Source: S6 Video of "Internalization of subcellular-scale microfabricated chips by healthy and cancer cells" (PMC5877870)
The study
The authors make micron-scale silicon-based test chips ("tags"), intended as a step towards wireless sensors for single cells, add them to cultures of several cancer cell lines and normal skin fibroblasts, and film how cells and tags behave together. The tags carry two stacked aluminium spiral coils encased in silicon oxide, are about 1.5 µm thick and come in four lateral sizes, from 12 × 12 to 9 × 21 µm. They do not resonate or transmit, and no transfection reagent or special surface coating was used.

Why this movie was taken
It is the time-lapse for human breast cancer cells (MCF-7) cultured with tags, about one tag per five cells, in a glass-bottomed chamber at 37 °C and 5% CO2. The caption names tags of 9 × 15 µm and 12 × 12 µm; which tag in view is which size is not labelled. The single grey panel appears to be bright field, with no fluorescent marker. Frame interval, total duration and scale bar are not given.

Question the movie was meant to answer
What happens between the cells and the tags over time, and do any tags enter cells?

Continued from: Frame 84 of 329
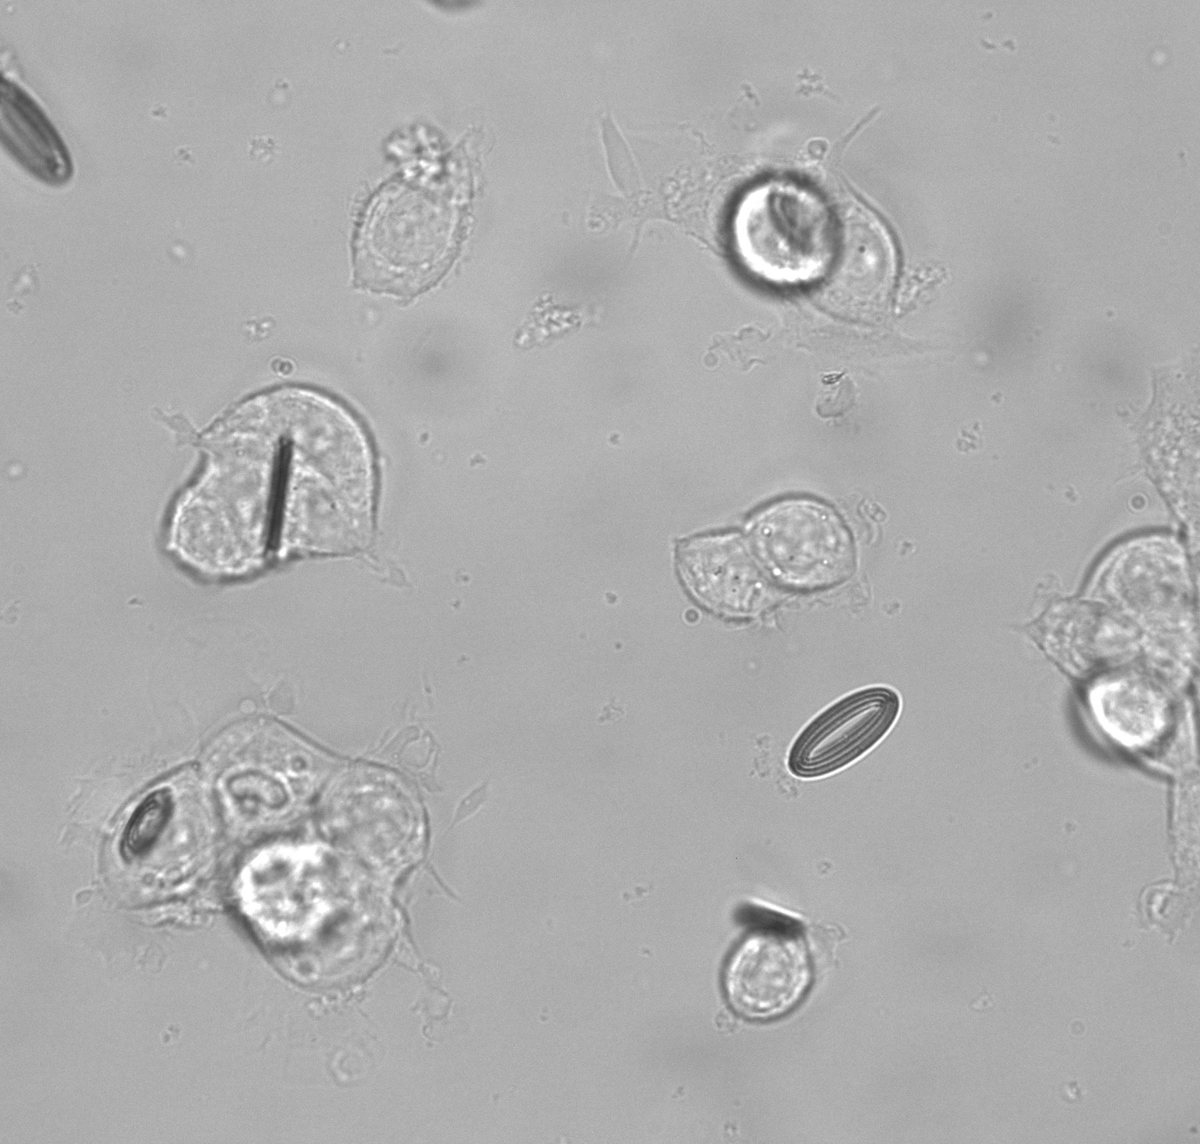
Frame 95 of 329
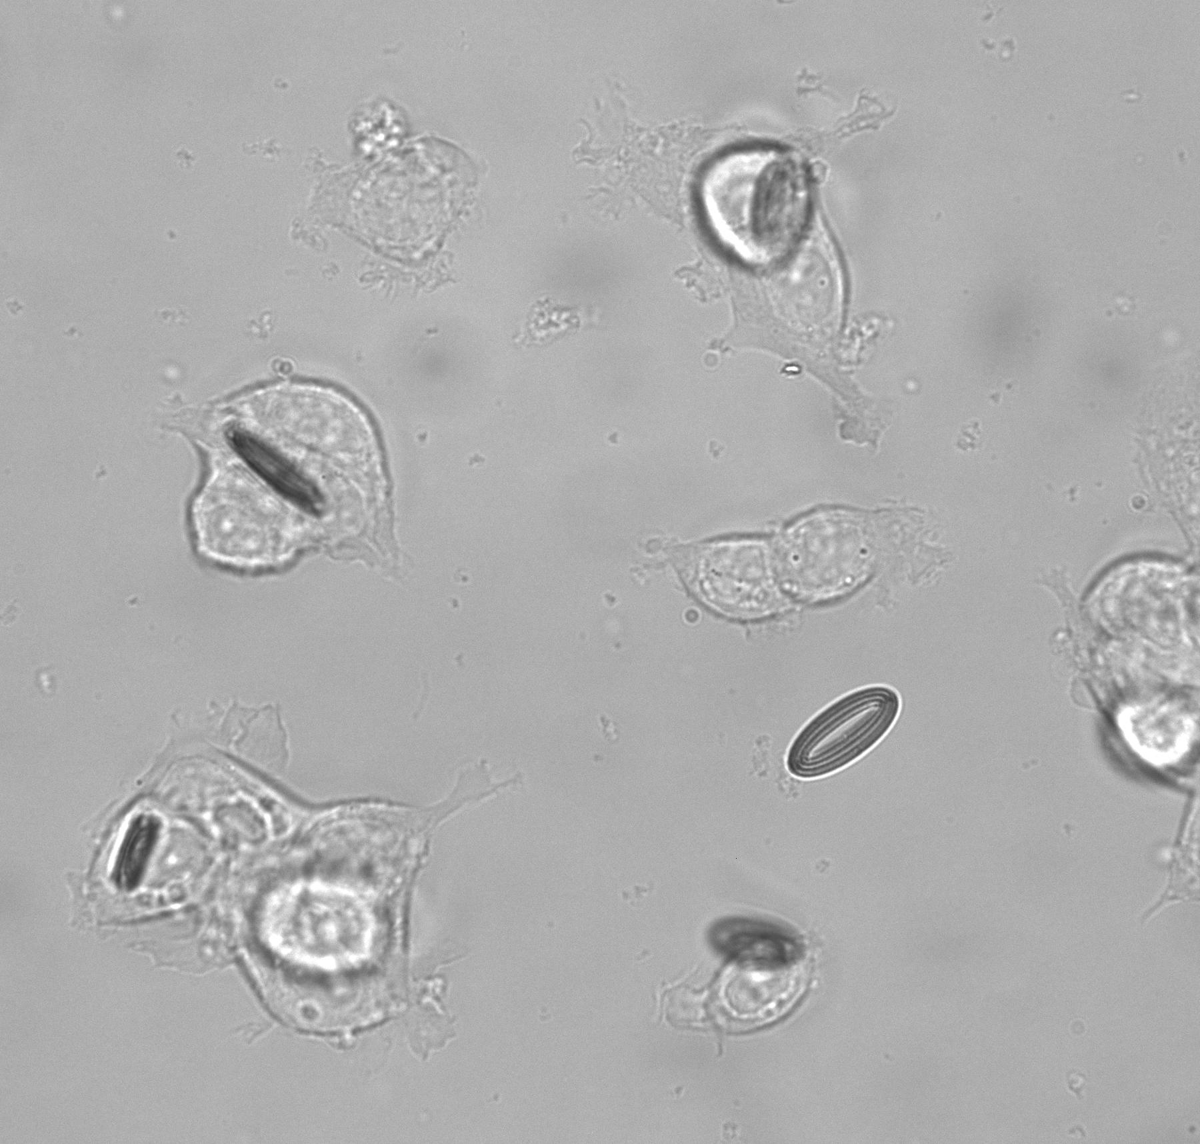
The left group is turning and its tag turns with it. The two smaller cells swung from beside their neighbours to below them while the tag pivoted steadily the same way, by roughly 50-60°, staying roughly along the border between them. Actomyosin forces transmitted through the junctions probably drive this. The tag's lower end has left the outer margin, so the group's outline now surrounds the tag, but that fits a tag sandwiched between cells as well as uptake.

In the lower island, the tag rolled toward edge-on beside the nucleus while its cell's margins protruded and retracted, again favouring uptake. A tagless neighbour's large vacuole gave way to a cluster, then a single ring, suggesting fission and fusion, perhaps of macropinosomes.

The upper right tag shifted to the rounded cell's edge as that cell became teardrop-shaped, so its location remains uncertain. The small lower-right cell began spreading a lamella while its tag tilted over it; this remains adhesion. The tag at the upper left edge was taken back out of view, and the untouched tag stayed still.

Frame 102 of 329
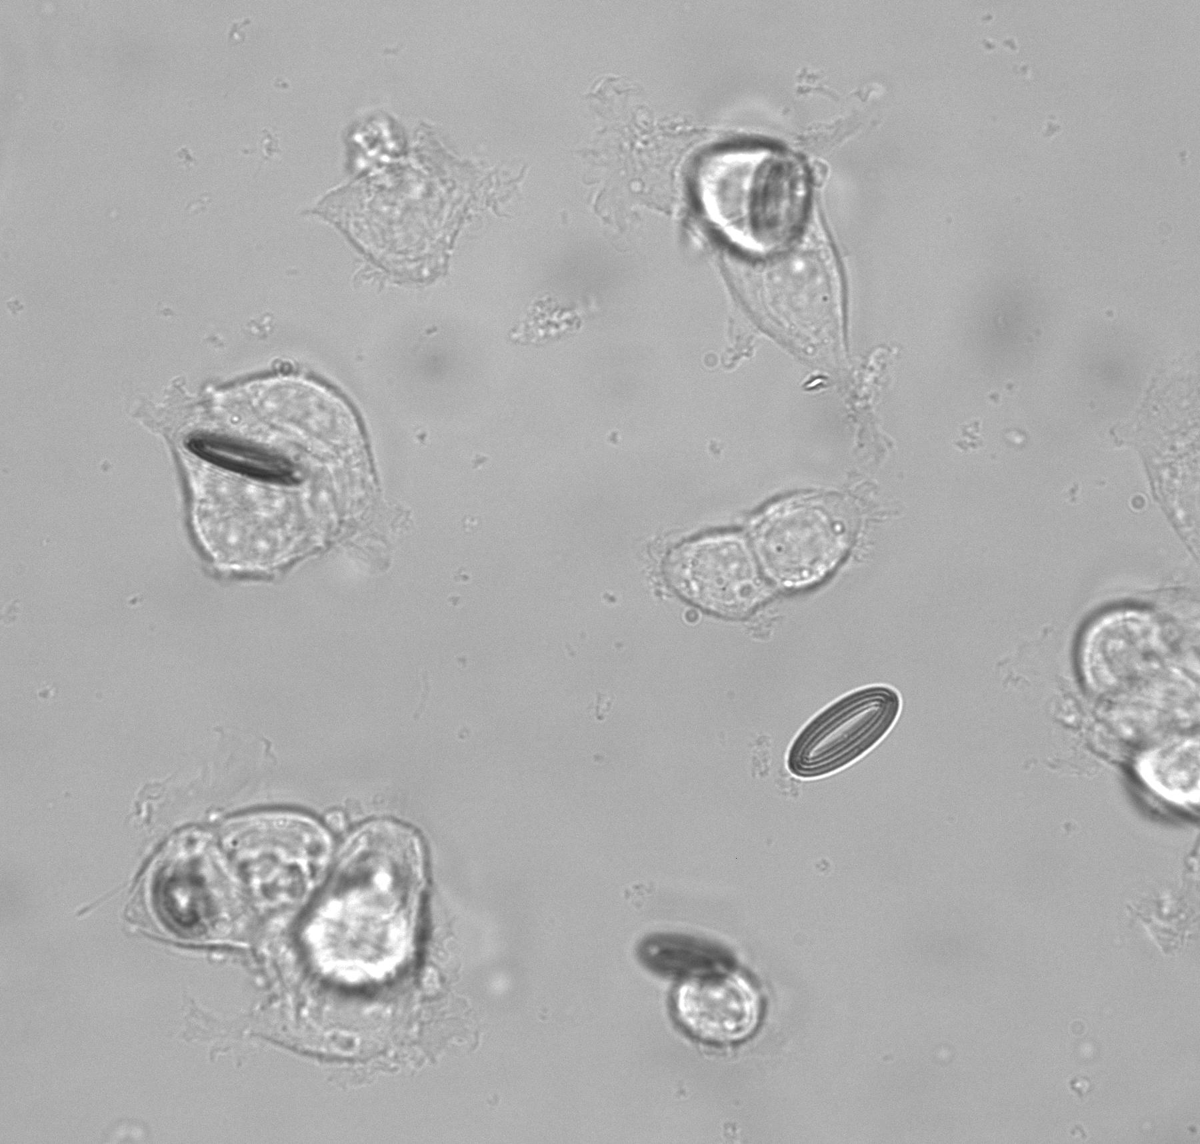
Contraction outweighs spreading over this interval, and the cells turn their tags as they reshape. In the lower island, the long protrusion at one corner lost its spread tip, thinned to a taut strand over several frames, then vanished in a single step, leaving a smooth, rounded margin. Adhesions at the tip probably weakened until actomyosin tension pulled it free. The tag-bearing cell also rounded and moved inward while its tag rolled from edge-on to face-on inside the cell outline, again favouring uptake without proving it. The neighbour's vacuole ring became a cluster again, so this looks like repeated remodelling, or vacuoles passing through focus.

The small lower-right cell abruptly withdrew its new lamella and rounded. Its tag swung to the cell's side and then partly back while overlapping one edge, so this remains adhesion.

In the left group, the tag kept pivoting the same way, though more slowly, while the outline changed little, so local junctional or cortical forces probably turn it. The upper right tag stayed near its cell's edge, and the untouched tag did not move.

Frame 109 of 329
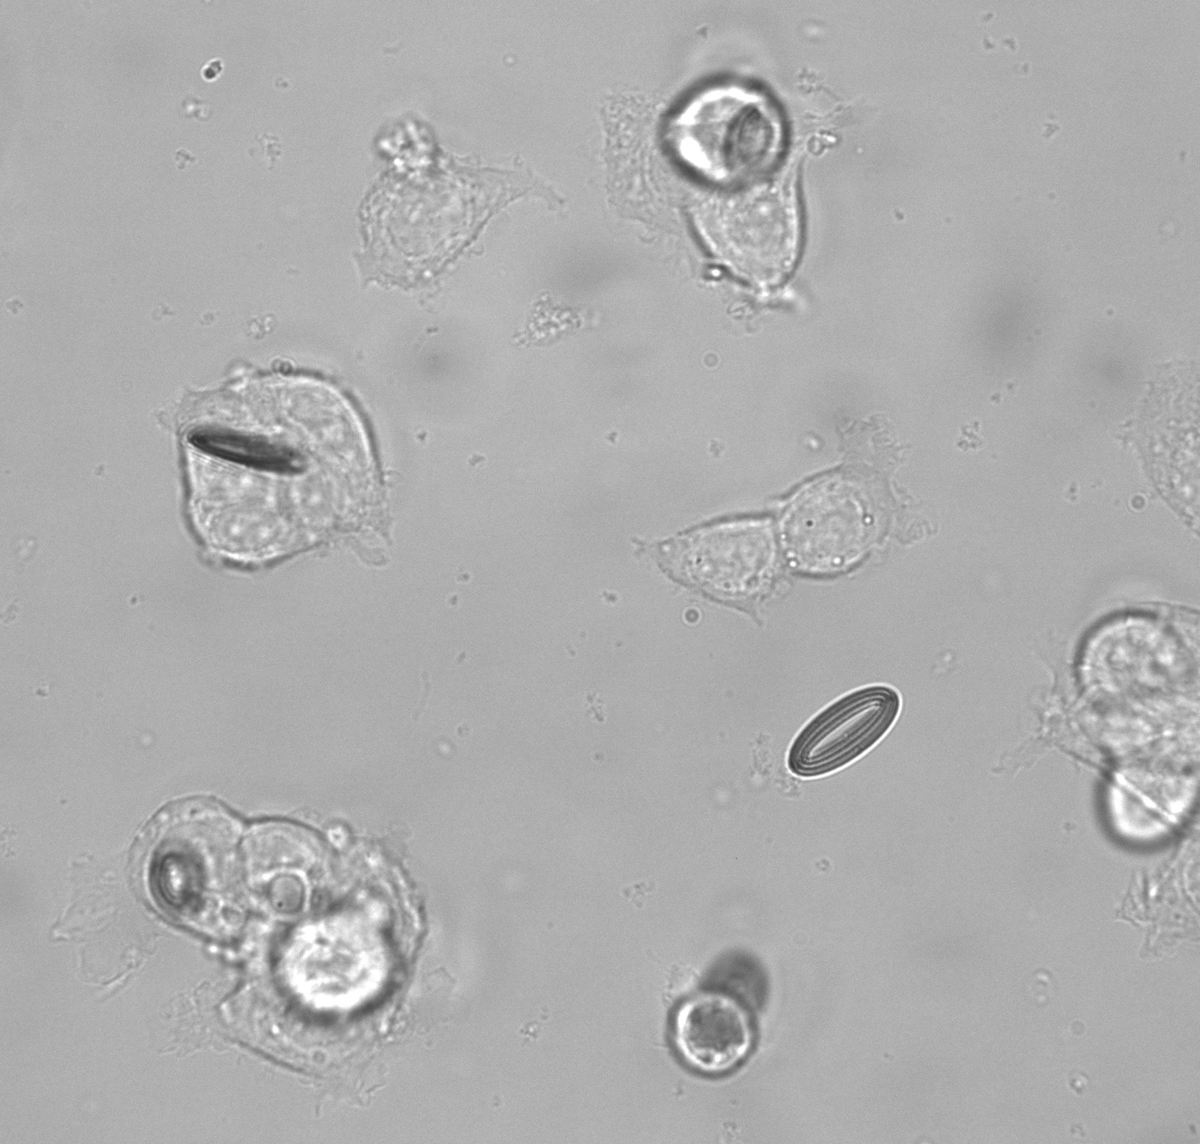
The spread partner of the upper right tag-bearing cell has released its rear and contracted. Its long tail narrowed, then was pulled in within one or two frames, leaving a blunt end, as expected when tail adhesions fail under actomyosin tension; the flat former spindle cell stays spread beside it. The tag-bearing cell shifted away from the lost anchorage with the tag still inside its outline, so the two remain mechanically linked; the tag could still be on top.

In the lower island, the tag-bearing cell bulged outward and pushed a broad, thin lamella over the glass. Its tag stayed deep within the outline rather than following the new edge, again favouring uptake. The neighbour's vacuole cluster became one round vacuole that persisted for several frames, strengthening the case for fusion.

The small round cell swung its tag across its upper side and tipped it out of focus while extending fine processes elsewhere. The tag still projects, so this remains adhesion. The left group's tag nearly stopped turning, showing that its rotation is intermittent, and the untouched tag stayed still.

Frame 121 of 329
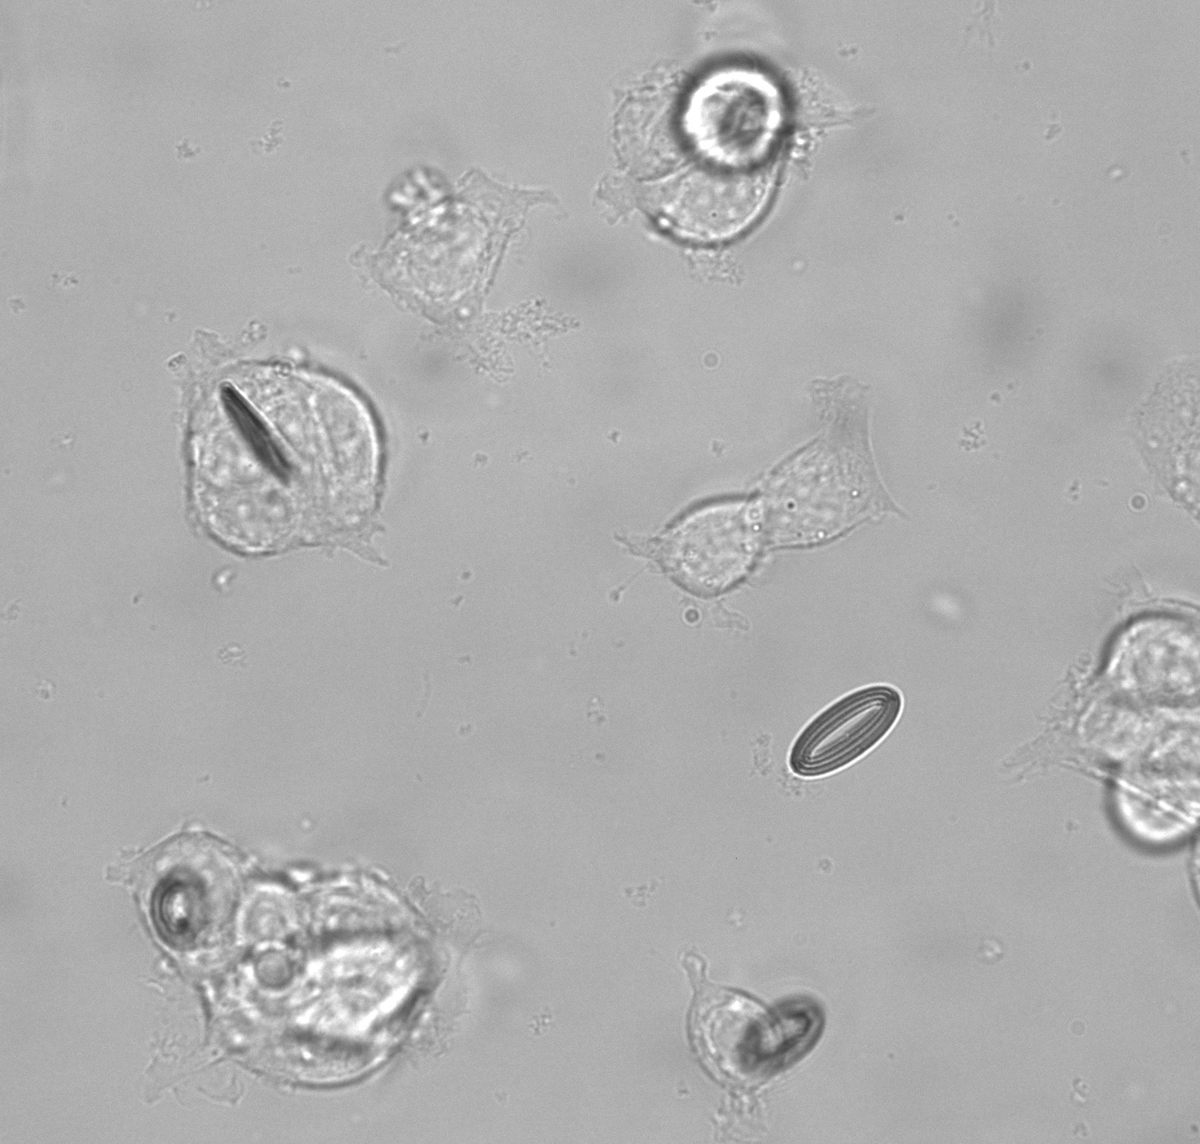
The small lower-right cell is spreading again and drawing its tag against itself. Over several frames it flattened from a refractile sphere and pushed out processes at opposite poles, while the tag swung from above it to its side. One end of the tag now overlaps the cell and the other projects, so this remains adhesion, perhaps with the cell spreading under or over it.

In the left group, the tag reversed its rotation: after pausing nearly level it swung back some 40° toward upright, while the outline hardly changed. A reversal without cell rearrangement points to local cortical or junctional actomyosin flow rather than rotation of the whole group. The tag's outer end withdrew from the margin, leaving it surrounded by the group's outline; uptake and sandwiching both remain possible.

In the lower island, the bright rounded cell flattened into its neighbours and a lamella spread alongside. The tag-bearing cell withdrew its broad lamella and ruffled elsewhere, yet kept its tag deep inside its outline, again favouring uptake. The neighbour's single vacuole persisted.

The upper right tag moved centrally over its rounded cell as the spread partner rounded and swung beneath it. The untouched tag stayed still.

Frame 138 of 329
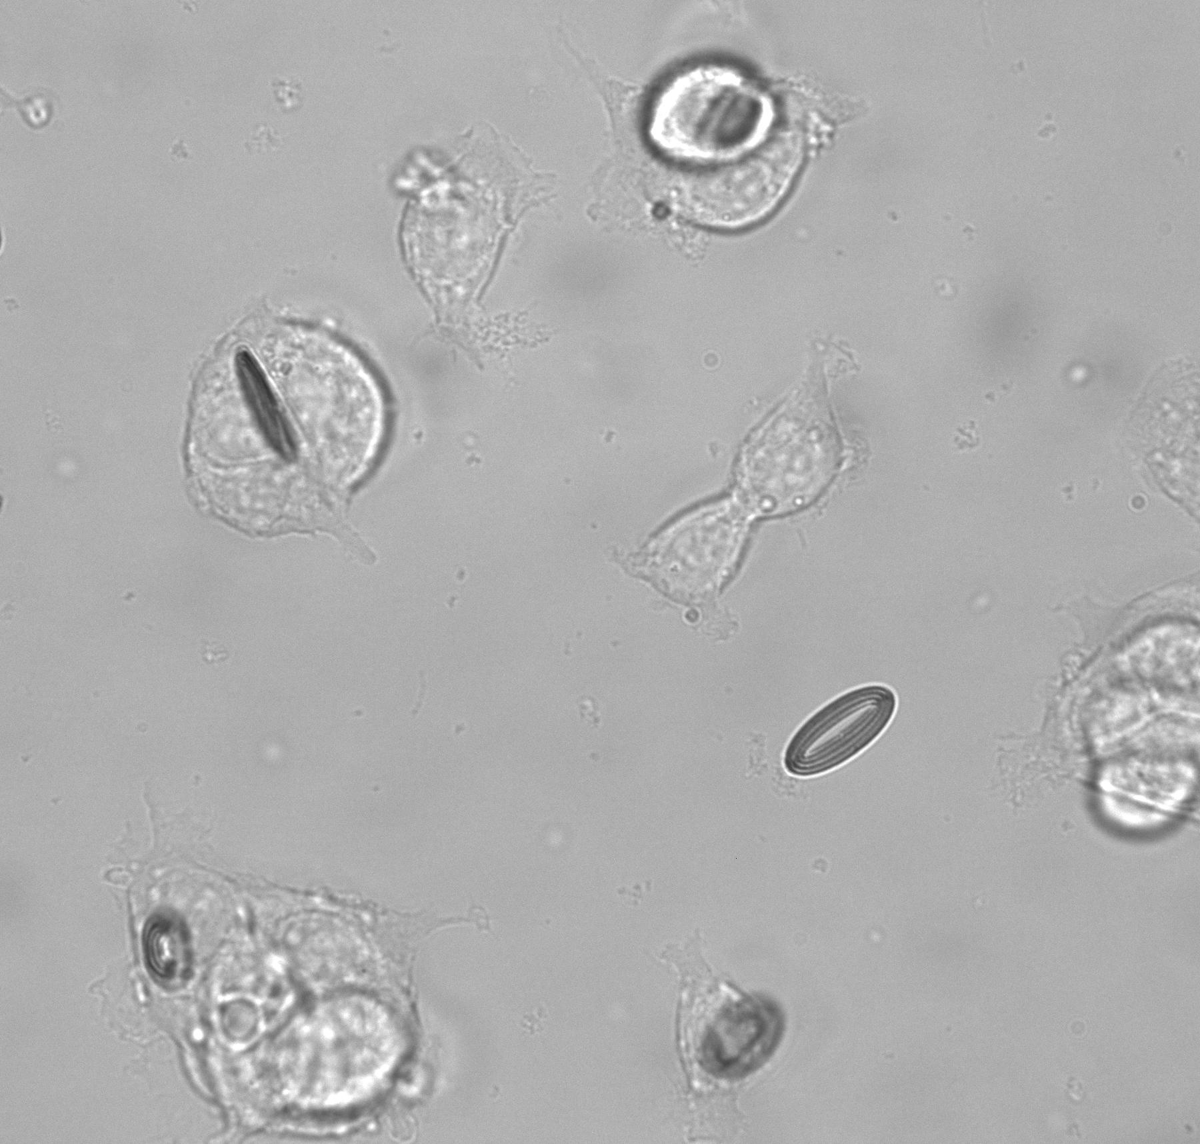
The cells are mostly spreading and tightening their contacts, and their tags turn as they reshape. In the lower island, the tag-bearing cell filled the cleft between itself and its neighbours, and a smooth concave edge, typical of a margin under actomyosin tension between adhesions, came to link it to a far corner that put out a thin process. Its tag travelled a little with the cell but stayed inside the outline, still favouring uptake. Smaller vacuoles reappeared around the neighbour's large one, so the single vacuole was not a stable end product.

The small lower-right cell elongated along its two poles while its tag swung inward until most of it overlapped the cell. No margin is visible outside the tag's far edge, so the cell is probably pressed against or beneath it.

The upper right rounded cell lengthened, its outline stretching around its tilting tag, which suggests firm cortical coupling or enclosure. In the left group, borders between four cells are visible and the right-hand cell has begun to dome; the tag turned steeper, then slightly back. The tagless central pair narrowed its junction to a neck, and the untouched tag essentially stayed put.

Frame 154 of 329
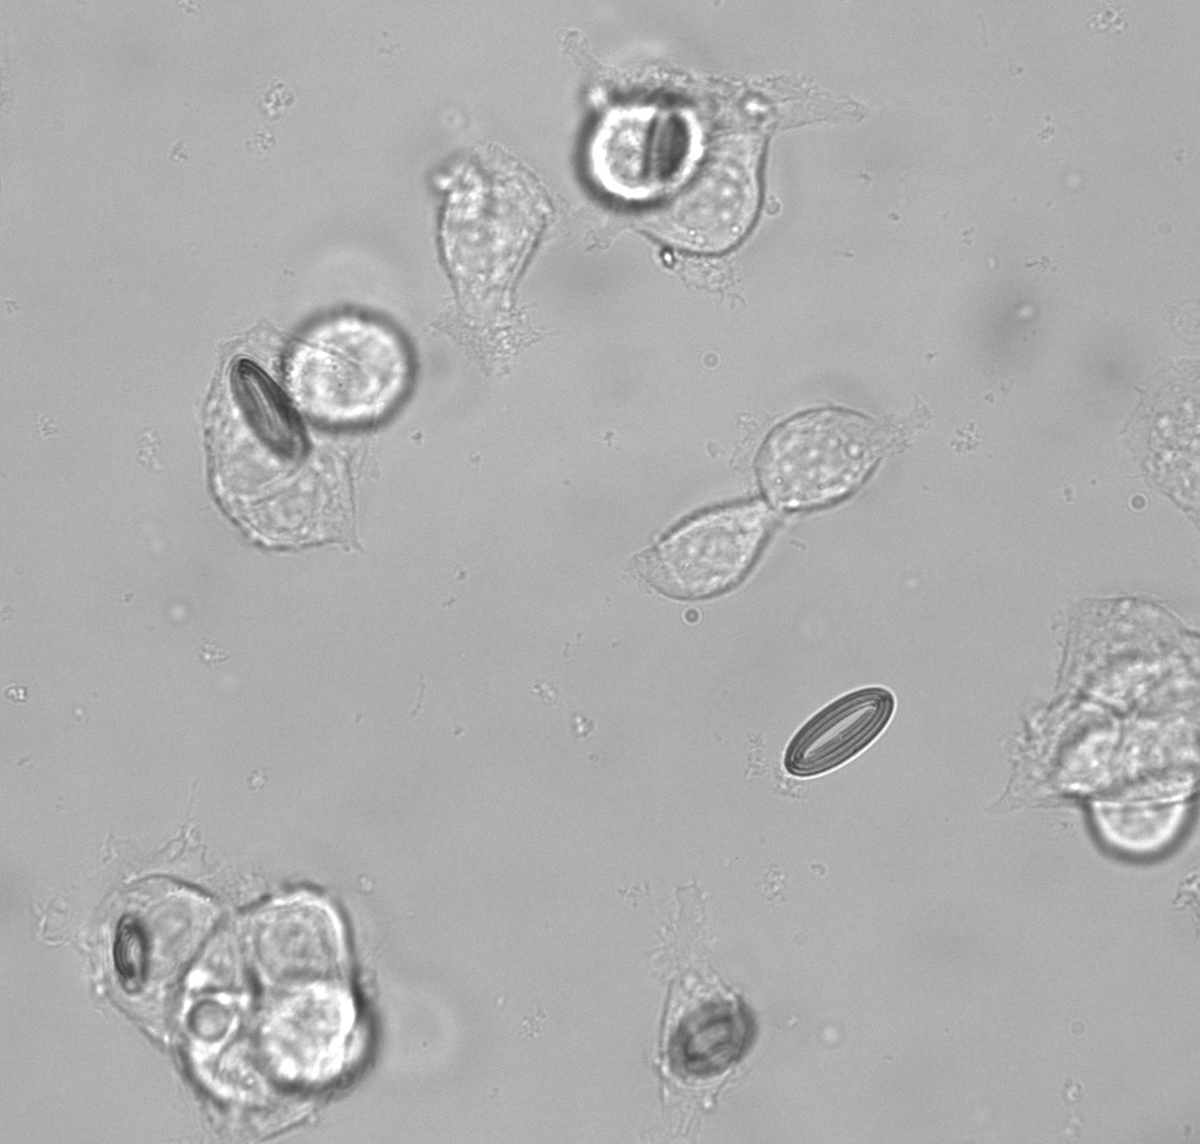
The right-hand cell of the left group has rounded up, probably entering mitosis. It drew in its margin over a few frames, became a bright, refractile sphere and stayed round, as expected when adhesions disassemble and cortical actomyosin and osmotic pressure raise cell tension. No chromosome plate is visible, so detachment or strong contraction remains possible. The group's tag did not follow: it stayed over the spread cell on the other side, with only its flank touching the sphere. This argues against the rounding cell having enclosed it; the remaining cells hold it, inside, on top or between them.

The upper right tag-bearing cell also rounded more tightly and shifted across its partner, keeping the tag within its outline.

The lower island contracted, losing its far corner process and reopening the cleft, while its tag rolled toward edge-on but stayed inside its cell, again favouring uptake. The neighbour that had flattened has domed into a bright sphere again. The small lower-right cell's tag swung outward, then back over it, so enclosure remains unproven. The untouched tag stayed still.

